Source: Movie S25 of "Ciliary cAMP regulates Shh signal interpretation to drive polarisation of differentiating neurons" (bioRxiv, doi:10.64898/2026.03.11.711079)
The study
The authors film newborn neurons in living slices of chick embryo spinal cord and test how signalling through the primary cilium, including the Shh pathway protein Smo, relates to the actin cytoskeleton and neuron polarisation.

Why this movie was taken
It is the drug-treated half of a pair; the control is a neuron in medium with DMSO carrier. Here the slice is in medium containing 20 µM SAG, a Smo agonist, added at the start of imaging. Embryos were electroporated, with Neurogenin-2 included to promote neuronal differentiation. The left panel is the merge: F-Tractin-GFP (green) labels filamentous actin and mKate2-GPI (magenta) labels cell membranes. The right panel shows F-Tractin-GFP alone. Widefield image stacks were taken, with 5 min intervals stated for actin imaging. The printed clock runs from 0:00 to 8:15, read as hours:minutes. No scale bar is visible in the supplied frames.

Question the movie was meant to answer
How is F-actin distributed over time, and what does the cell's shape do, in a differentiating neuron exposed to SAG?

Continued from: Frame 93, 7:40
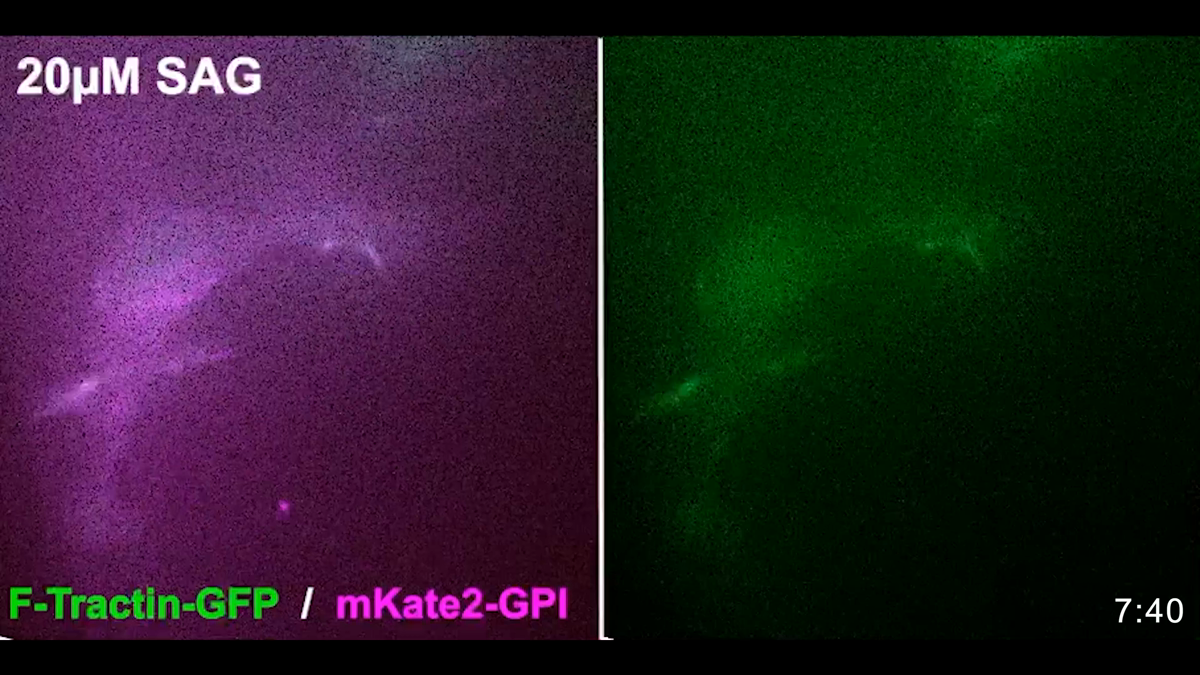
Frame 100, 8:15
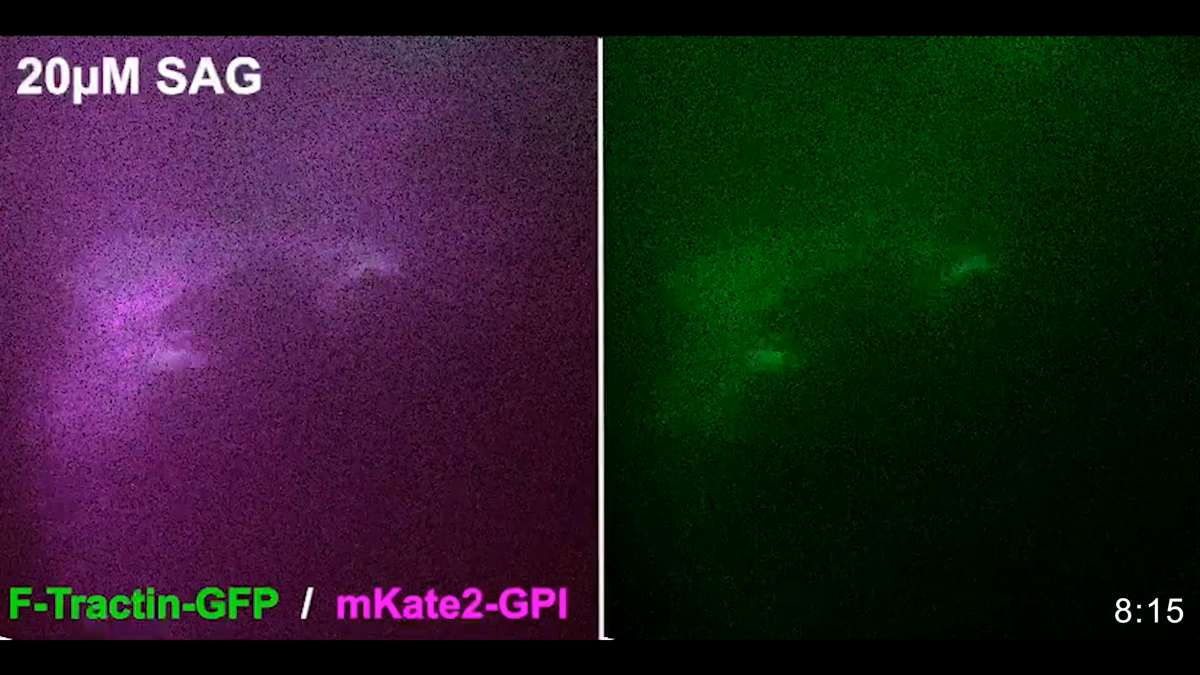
The neuron ends the movie without a dominant leading process, its actin split between two short-range sites. The strong shaft branch noted at 7:40 does not consolidate: it loses most of its F-Tractin by 7:45, briefly sharpens at 7:50, and is down to faint specks by 8:05. The spike on the other side of the shaft gains F-Tractin at 7:45, then draws closer to the body, becoming a short, blunt, actin-rich protrusion by 8:15. The blurred shaft beyond it fades by 8:00 with little visible shortening, so retraction and loss of focus cannot be separated here.

The opposite process persists but makes little headway, its curved front condensing to a focus at 7:50 and reshaping into a small arc by 8:15. A bright membrane speck seen beyond the shaft at 7:40 drifts toward the old tip's site and vanishes by 8:00; it is probably loose debris.

Across the movie, the neuron twice built a leading process and twice lost it. It can therefore polarise in SAG but does not hold an axis, as if protrusion sites form without being stabilised. The paired DMSO neuron, filmed the same way, kept one advancing process for 6.5 h, which makes altered Smo signalling a plausible cause and phototoxicity a less likely one, though one cell each cannot settle it.

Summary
A newborn neuron polarises when local actin assembly and adhesion stabilise one protrusion over its rivals; how Smo activity affects this is what the study tests. In SAG, this neuron began with a broad, angular body and F-Tractin dense at one end (0:00). It tried three protrusion sites by 0:40, then favoured one, whose growth cone advanced about two body lengths by 1:45, leaving filopodia along the shaft. The cone turned and stalled by 2:50, and from 3:40 the process retracted, losing about half its length in 20 min, after rival actin sites had appeared on the shaft and the body's flank. By 4:40 the neuron was rebuilding a process from the same end, and by 6:35 it was long, with a second process opposite. The rebuilt process lost its growth cone at 7:10 to 7:25. A shaft branch then failed, and at 8:15 F-Tractin marked only two short-range sites. Actin probably drove each advance; contraction or lost adhesion could explain the withdrawals, but neither was measured.

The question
The movie answers it for one cell. F-actin was not held at one site: F-Tractin moved from the body's end (0:00) to a growth cone (1:45), back to the body (3:55), to a new front (4:40 to 6:35), then to two separate sites (8:15). The cell's shape followed, from angular to unipolar, nearly process-free, unipolar again, bipolar, and finally without a dominant process. In the paired DMSO neuron, F-Tractin stayed at the front of one process that advanced without collapse to about 6:30, although shaft foci and side protrusions formed there too. The contrast is therefore in stability, and it fits an effect of SAG, but one cell per condition cannot prove it. Late dimming and blur weaken the shape reading, especially from 7:25 to 8:15. How SAG might act is open: in earlier work blocking Smo with cyclopamine also collapsed axons (PMC7252506), so this may be a failure to keep the Gli-independent mode of Shh signalling that supports the axon, rather than simply more Smo output.

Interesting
First, new actin sites came before each collapse, not after it: a shaft focus at 2:55 and a flank focus by 3:30 preceded the retraction at 3:40, and a mid-shaft focus preceded the loss at 7:20. Rival sites might starve the growth cone of actin or its regulators. Confidence is low to moderate, since there are two events and the DMSO neuron carries a shaft focus without collapsing. Triggering Rac locally on the shaft or flank and watching the growth cone would test it.

Second, the neuron rebuilt its process where the first was lost (3:55 to 4:40), and a small actin focus lay at this junction from about 3:40, through the retraction and the regrowth. It might mark a retained polarity landmark, such as centrosome position or stable microtubules. Confidence is low to moderate, because neither is labelled. Labelling centrosome, cilium and microtubules through a collapse would test it.

Third, actin moved outward from the body's base along the shaft at 1:50 to 2:35 and 5:45 to 6:25, and the shaft was thicker after the second passage. In hippocampal neurons, actin waves widen the neurite and cause only transient growth (PMC4805541). Such waves may be normal here, with SAG affecting whether their delivery is consolidated. Confidence is moderate for the movement and low for the role, since cytoplasmic flow could look similar. Faster volumetric imaging with a cytosolic marker, plus Arp2/3 inhibition, in SAG and DMSO would test this.

